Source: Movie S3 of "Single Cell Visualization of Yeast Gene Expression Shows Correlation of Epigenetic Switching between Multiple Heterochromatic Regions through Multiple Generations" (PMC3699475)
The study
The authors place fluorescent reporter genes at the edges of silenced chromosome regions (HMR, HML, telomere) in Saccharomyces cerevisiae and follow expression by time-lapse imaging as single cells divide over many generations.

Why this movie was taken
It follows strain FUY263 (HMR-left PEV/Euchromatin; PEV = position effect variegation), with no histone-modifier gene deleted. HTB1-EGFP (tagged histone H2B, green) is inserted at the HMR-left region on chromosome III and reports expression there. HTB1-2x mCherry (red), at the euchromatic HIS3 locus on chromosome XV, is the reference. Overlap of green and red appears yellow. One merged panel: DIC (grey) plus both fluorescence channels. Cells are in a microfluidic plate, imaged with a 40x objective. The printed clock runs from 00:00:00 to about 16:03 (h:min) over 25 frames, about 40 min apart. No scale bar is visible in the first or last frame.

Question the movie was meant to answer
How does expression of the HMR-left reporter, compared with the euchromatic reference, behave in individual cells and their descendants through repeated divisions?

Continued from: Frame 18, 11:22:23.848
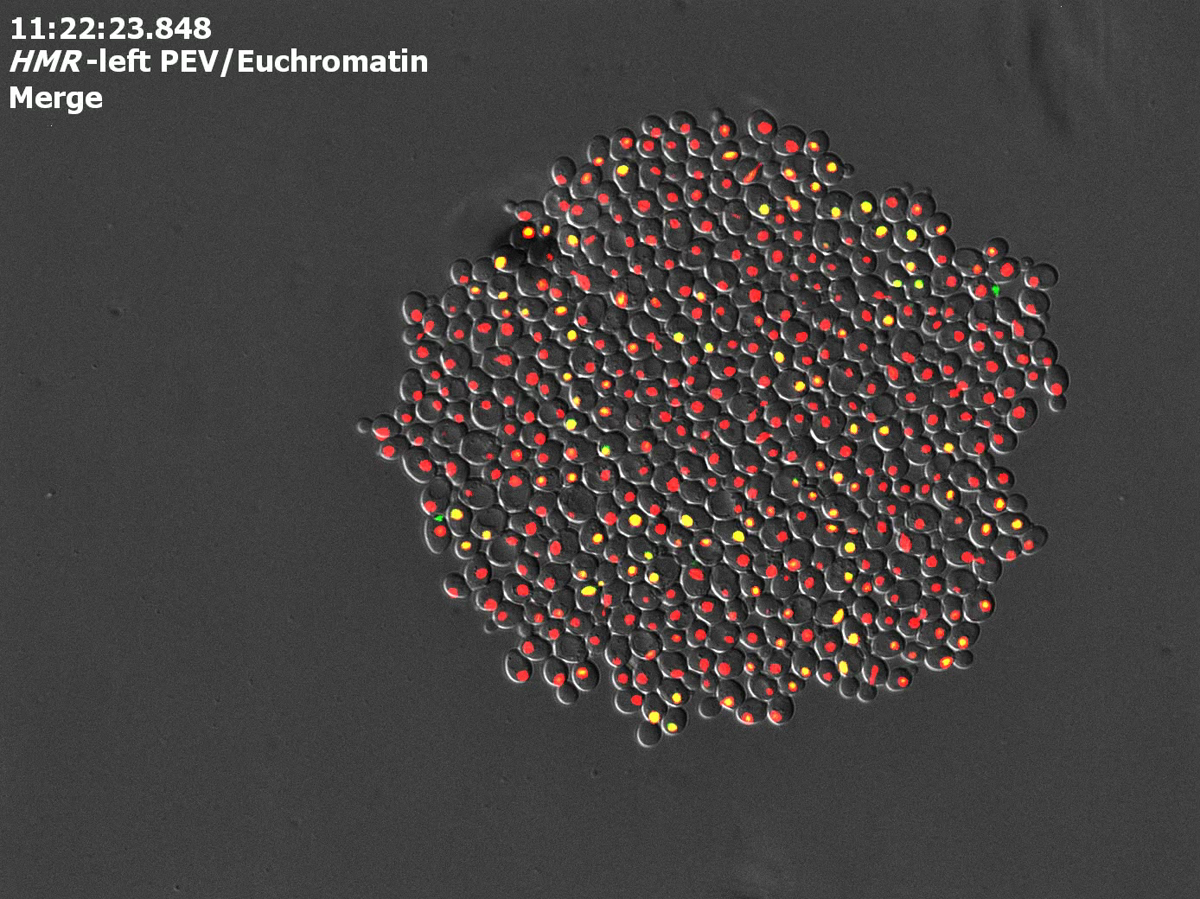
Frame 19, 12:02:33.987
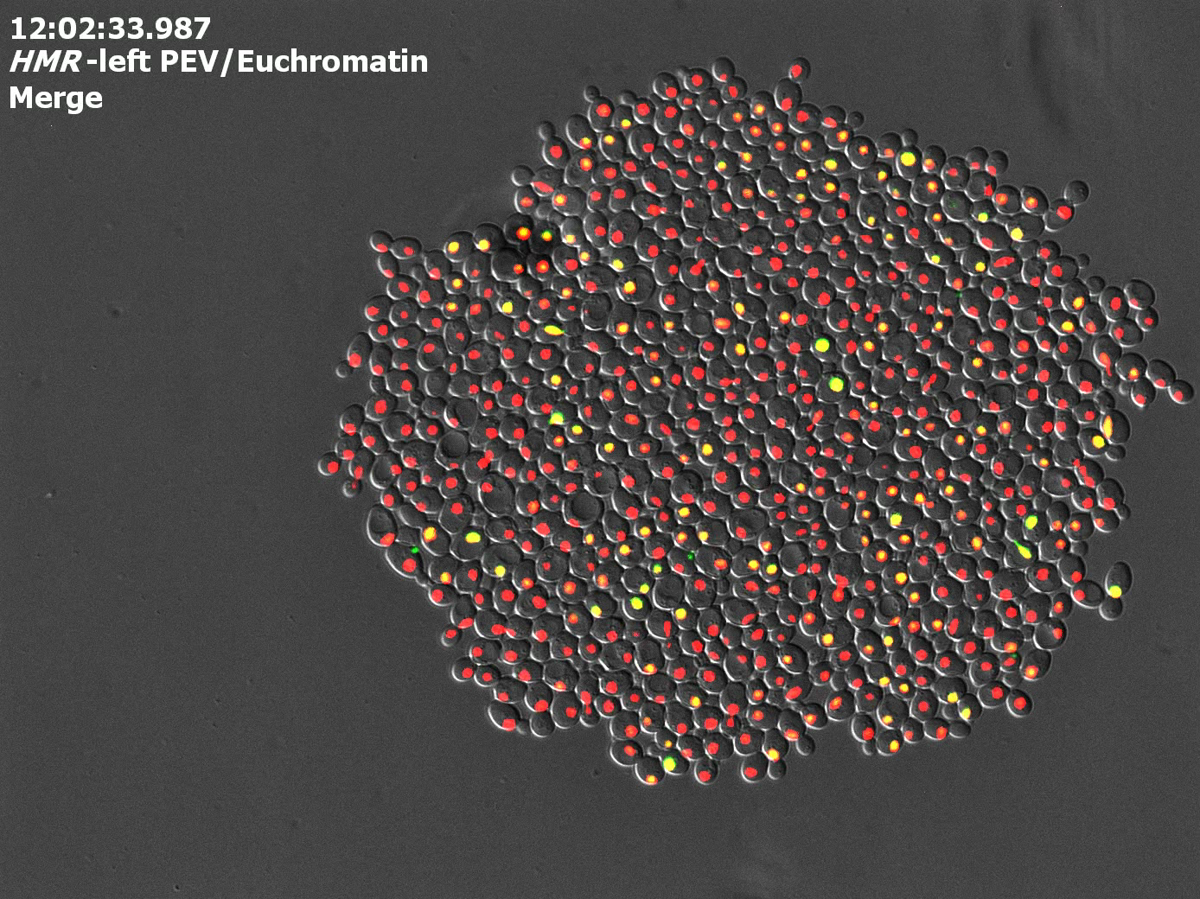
A few cells are probably making fresh EGFP-H2B from HMR-left while most keep it silenced. In the upper-central interior, two neighbouring EGFP-rich nuclei, probably the same pair seen earlier, have enlarged; each roughly doubled its EGFP while mCherry rose only about a half. Dilution cannot raise that ratio, so Sir coverage is probably still absent there, and the joint rise fits H2B synthesis in S phase. A focus shift could contribute, although nearby mCherry-dominant nuclei did not change in the same way.

The colony's area grew by roughly 40% in 40 minutes, consistent with the earlier doubling pace of about 80 minutes. Most of the added nuclei are mCherry-dominant, as expected if silencing is usually inherited. Near the right margin, an EGFP-rich nucleus is drawn out into a tail, probably in anaphase, and several mCherry-dominant nuclei are also stretched.

The EGFP-rich group at the lower-left edge persists. The lower tip now has one strongly EGFP-rich nucleus with fainter ones beside it; one frame cannot tell fading expression from a focus difference.

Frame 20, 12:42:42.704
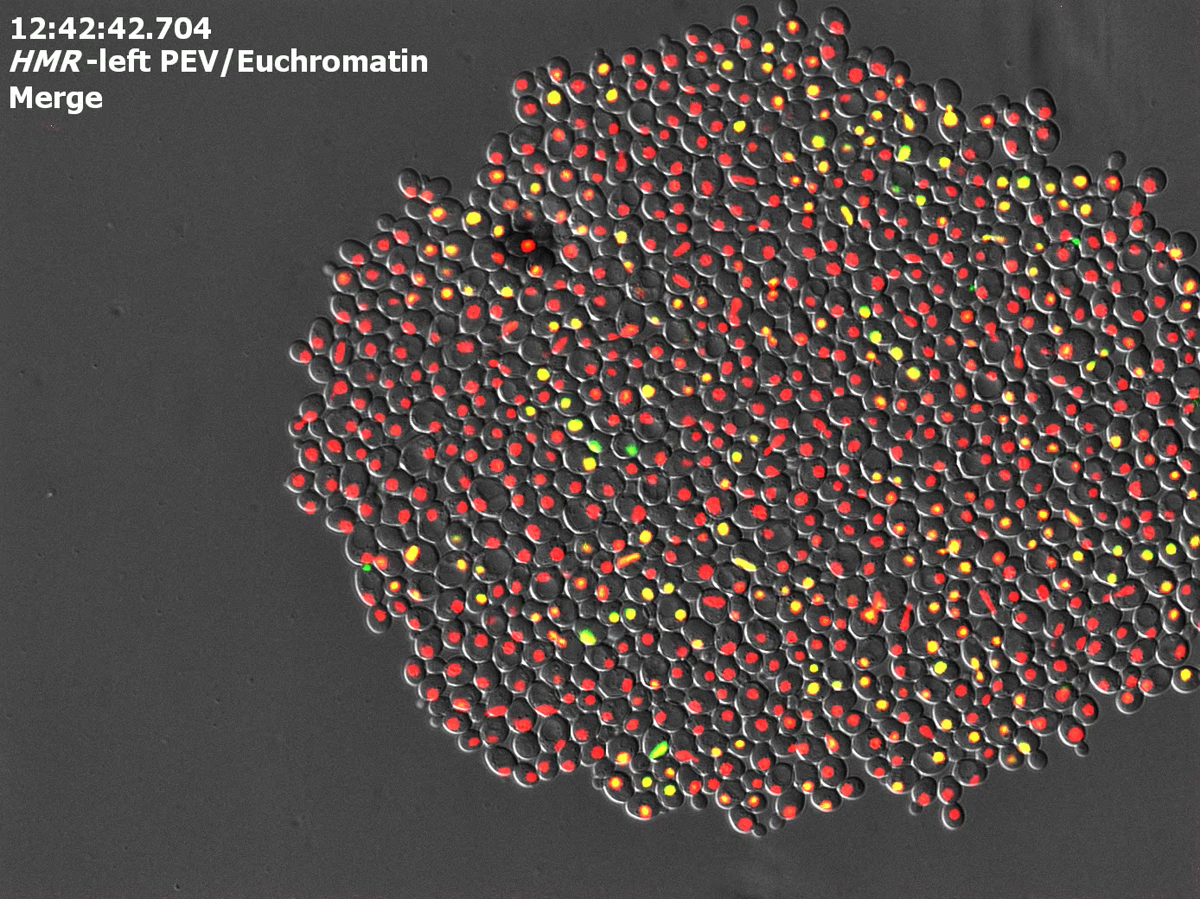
The EGFP-expressing state is being passed through divisions, with several EGFP-rich cells each leaving a small EGFP-rich group. The upper-central pair is now probably four, a short row of nuclei that are smaller than the two before but still EGFP-rich. Together the four hold over a third more visible EGFP than the pair did. Inherited histones alone could carry EGFP into daughters but could not raise the total, so HMR-left probably stays active there, with Sir coverage still absent, although one division is a short test. Near the right margin, the nucleus that was drawn out and its EGFP-rich neighbour have probably become the cluster of about five there.

The lower tip again holds several EGFP-rich nuclei, one elongated and probably in anaphase, so the fainter look of that group 40 minutes ago was probably not lasting silencing.

Most nuclei remain mCherry-dominant, and many are stretched, probably in anaphase, so the silenced majority multiplies alongside. The colony now runs out of view on the right, so counts are incomplete.

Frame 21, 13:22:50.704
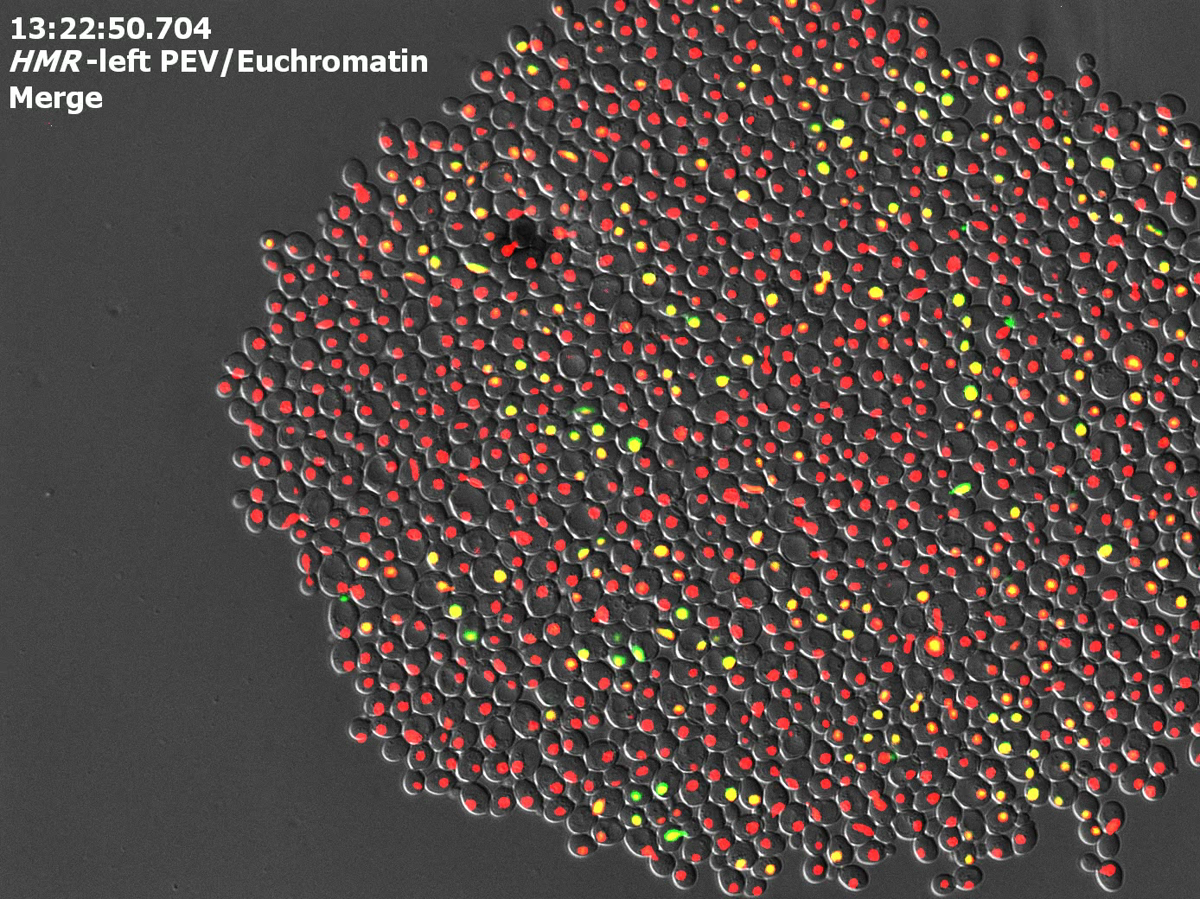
Cells with active HMR-left are completing divisions without losing the expressing state, while the silenced majority multiplies around them. At the lower tip, the stretched EGFP-rich nucleus has probably finished anaphase as two neighbouring compact EGFP-rich nuclei, and another nearby is now elongated. Their EGFP share stays high, so both products probably keep making the tagged histone, although 40 minutes is only about half a doubling and inherited protein still contributes.

The left-central EGFP-rich group has grown from about seven to about ten nuclei; a few at its border look more mixed, which focus could explain, since one faint, EGFP-dominated nucleus in the group is now bright. Near the lower-left margin, a large EGFP-rich nucleus has probably divided into one nucleus that is still EGFP-rich and one that leans toward mCherry. Division shares old histones evenly, so this pair could be an early sign of Sir proteins re-covering the reporter in one product, or only a focus difference.

Most added nuclei are mCherry-dominant, fitting inherited silencing with only occasional switching.

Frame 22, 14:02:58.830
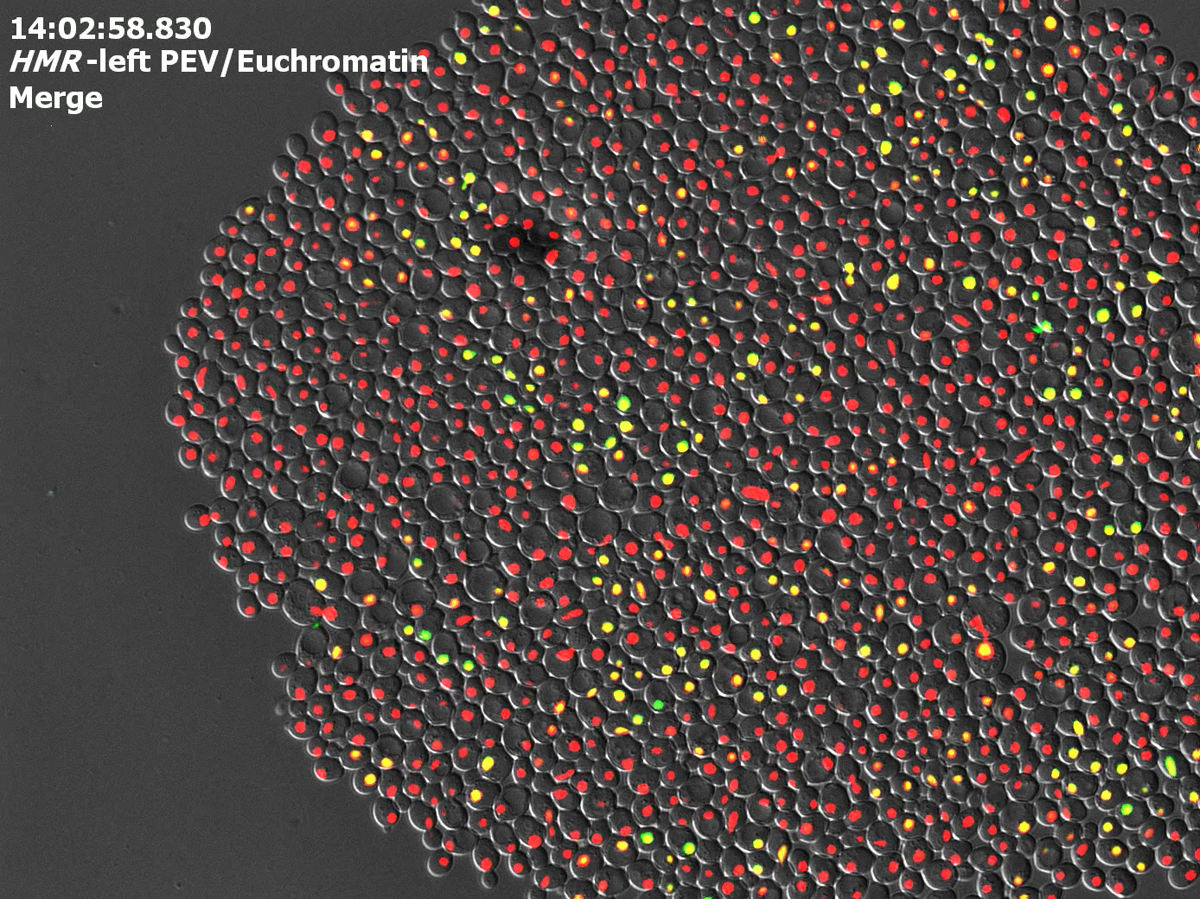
The HMR-left gene is staying active through divisions in several families and has probably switched on in a new one. At the lower-left edge, three neighbouring nuclei are now EGFP-rich on a stretch of flank that held only mCherry-dominant nuclei 40 minutes ago. Dilution cannot raise EGFP share, so Sir coverage was probably lost in this lineage, perhaps in an ancestor of all three. Cells shifting in from elsewhere, or faint EGFP crossing the visible limit, remain possible.

Established families persist as well. Near the upper left, the stretched EGFP-rich nucleus has probably finished anaphase as two compact EGFP-rich nuclei, while the adjacent EGFP-rich pair is still a pair. At the lower-left margin, two EGFP-rich nuclei have probably become a row of four. The left-central group now has about 15 nuclei, nearly all EGFP-rich, so the mixed look of some members was probably focus. Inherited histone helps, but with mCherry-H2B still being made, the sustained ratio suggests Sir coverage remains absent there.

The silenced state is at least as stable: elsewhere on the broad left flank, nuclei have multiplied and almost all remain mCherry-dominant. Switching is therefore probably rare per division, and the mosaic grows mainly by inheritance. The colony now overruns the view above, below and to the right, so overall proportions are uncertain.

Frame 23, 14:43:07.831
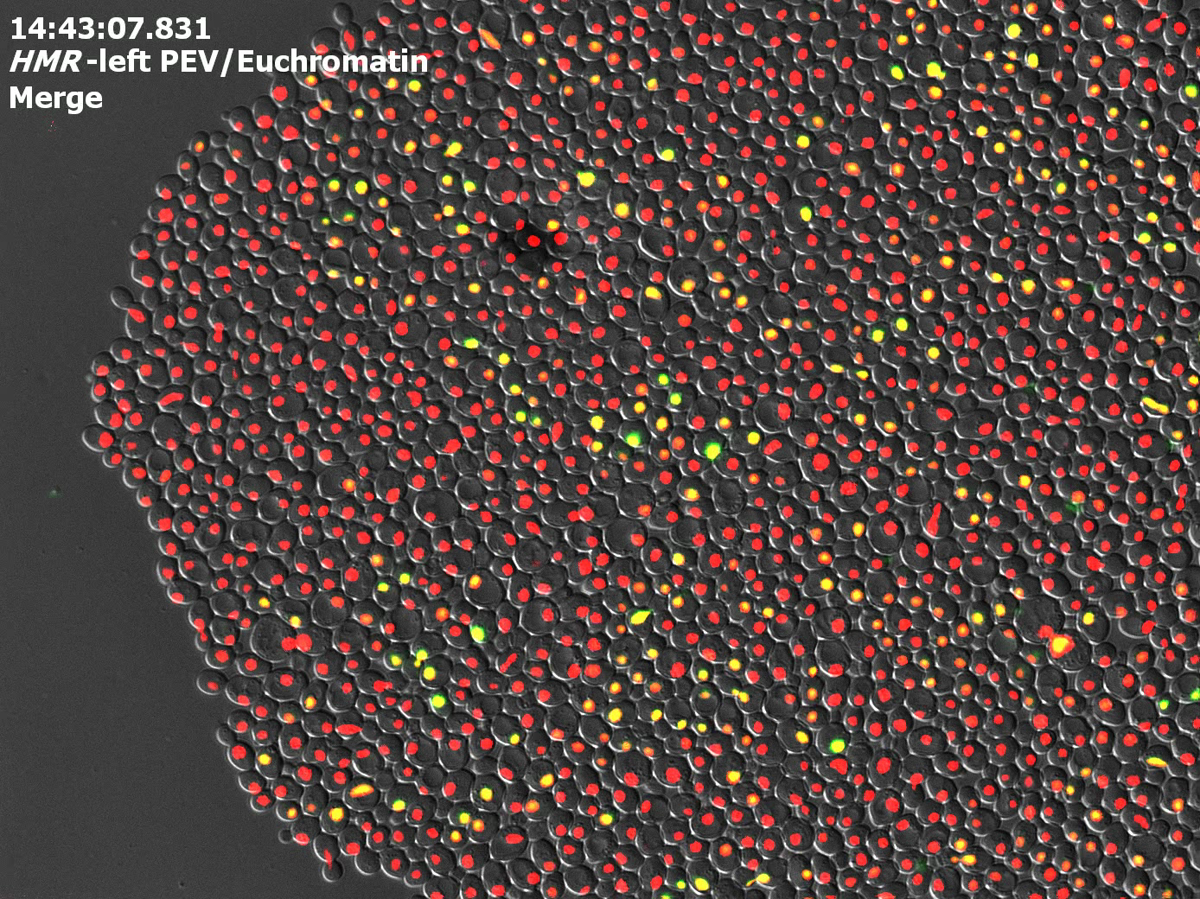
HMR-left stays active in most expressing families, and the recently activated one on the lower-left flank is holding its state. That flank now carries several EGFP-rich nuclei, one of them stretched and probably in anaphase, alongside two more mixed neighbours. Just up the margin, another EGFP-rich nucleus has appeared among cells that were all mCherry-dominant 40 minutes ago, so a second lineage has probably lost Sir coverage, unless that cell moved in.

Further up the flank, a single EGFP-rich nucleus has probably divided into a close EGFP-rich pair, and another, just above the large vacuolated cell, appears to have become two. Nearby, the row of four has tightened into a cluster of four or five still rich in EGFP. Below that large cell, by contrast, one elongated EGFP-rich nucleus has probably finished anaphase as two nuclei, one with a lower EGFP share. Sir proteins may have re-covered its reporter, but division alone shares old EGFP and mCherry histones equally, so the lower ratio requires new mCherry-H2B or a focus change.

The large cell and its neighbour each hold an mCherry-dominant nucleus pressed against their shared boundary, as they have since 12:42. They are probably two separate cells, perhaps mother and daughter, rather than one cell in mitosis.

Across the rest of the left flank, the silenced majority keeps dividing and pushes the colony edge outward, so stable inheritance still outweighs switching.

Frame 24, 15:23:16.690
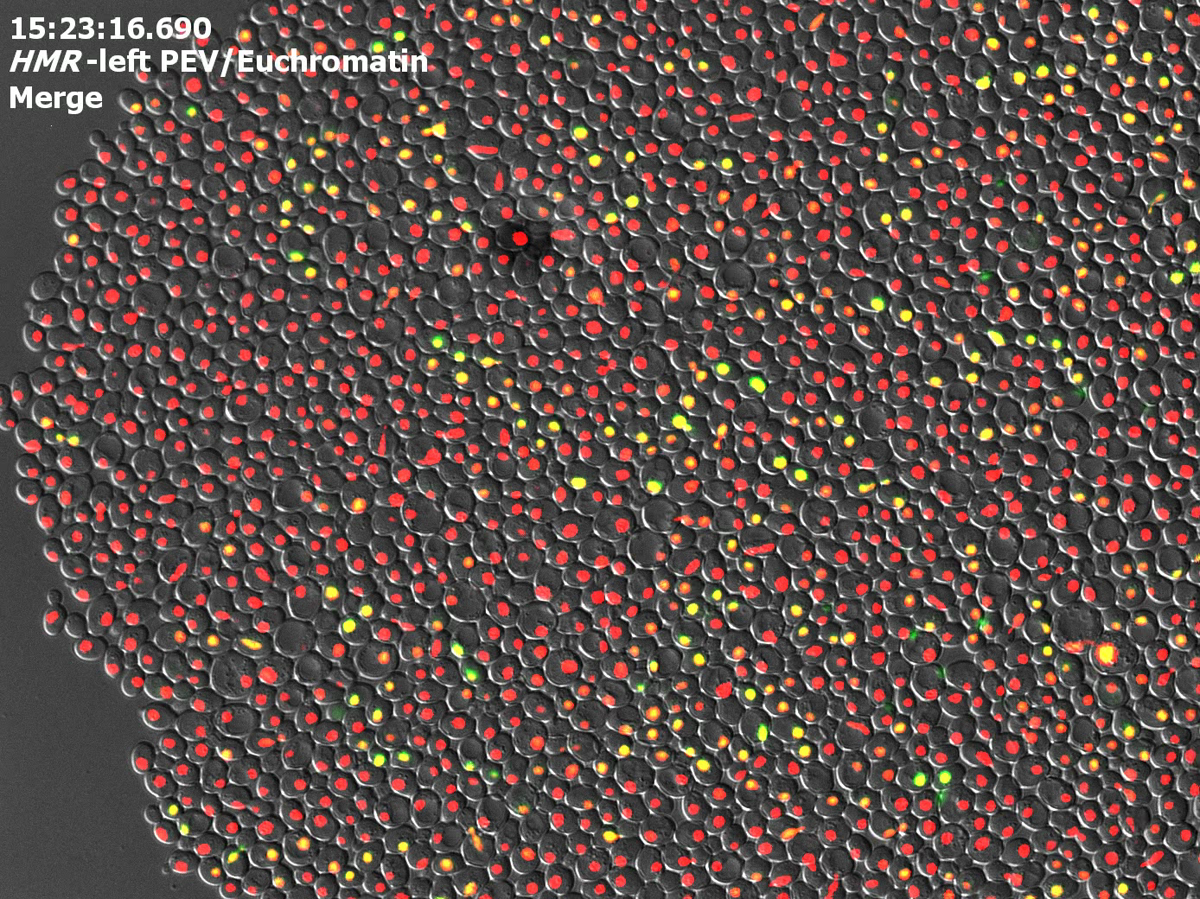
A silenced lineage has probably switched HMR-left back on at the far left margin. Three neighbouring nuclei there, two of them EGFP-rich, sit where only mCherry-dominant nuclei were seen 40 minutes ago. Dilution cannot raise EGFP share, so Sir coverage was probably lost, perhaps in a mother before division so that its daughter shared the active state. Cells moving in from another focal plane remain possible. Just above the lower-left EGFP-rich pair, a previously intermediate nucleus is also now brighter and EGFP-rich, consistent with rising synthesis.

Expression that began recently is also being passed on: the single EGFP-rich nucleus that appeared on the lower-left margin 40 minutes ago is now probably two, both with a high EGFP share.

Established expression persists as well. The EGFP-rich pair remains, one EGFP-rich nucleus near the large vacuolated cell is stretched, probably in anaphase, and the cluster below now has about six members. Most nuclei on this flank stay mCherry-dominant as the edge advances, so switching remains the exception and inheritance the rule.

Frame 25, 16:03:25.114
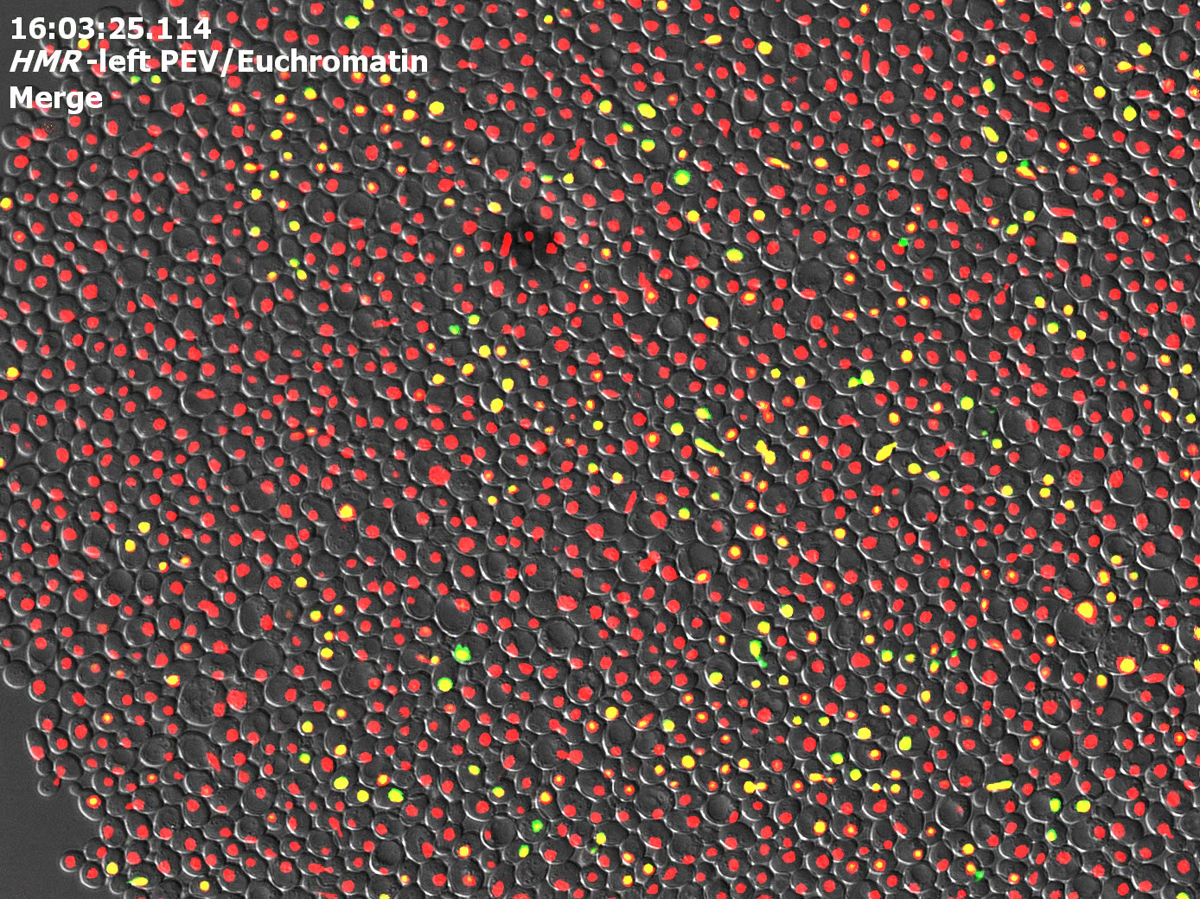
Most expressing families end the movie with HMR-left still active, and an intermediate family has probably raised its output. Inward from the left margin, two nuclei with modest EGFP have probably become four, two of them strongly EGFP-rich. Division and dilution cannot raise EGFP share, so Sir coverage has probably loosened there, unless focus improved.

Inheritance is clearer near the large vacuolated cell, where three EGFP-rich nuclei have probably become five, and the cluster below has grown from about six to eight. Beside that cell, the stretched EGFP-rich nucleus and its neighbours seem to have given way to one EGFP-rich and several fainter, mCherry-leaning nuclei. Re-silencing followed by new mCherry-H2B is possible, though focus could contribute.

The far-left trio has largely left view, so its proposed reactivation remains untested. The mCherry-dominant majority keeps multiplying. With one euchromatic reference strong throughout, the mosaic is best explained by heritable, occasionally reversible silencing at HMR-left.

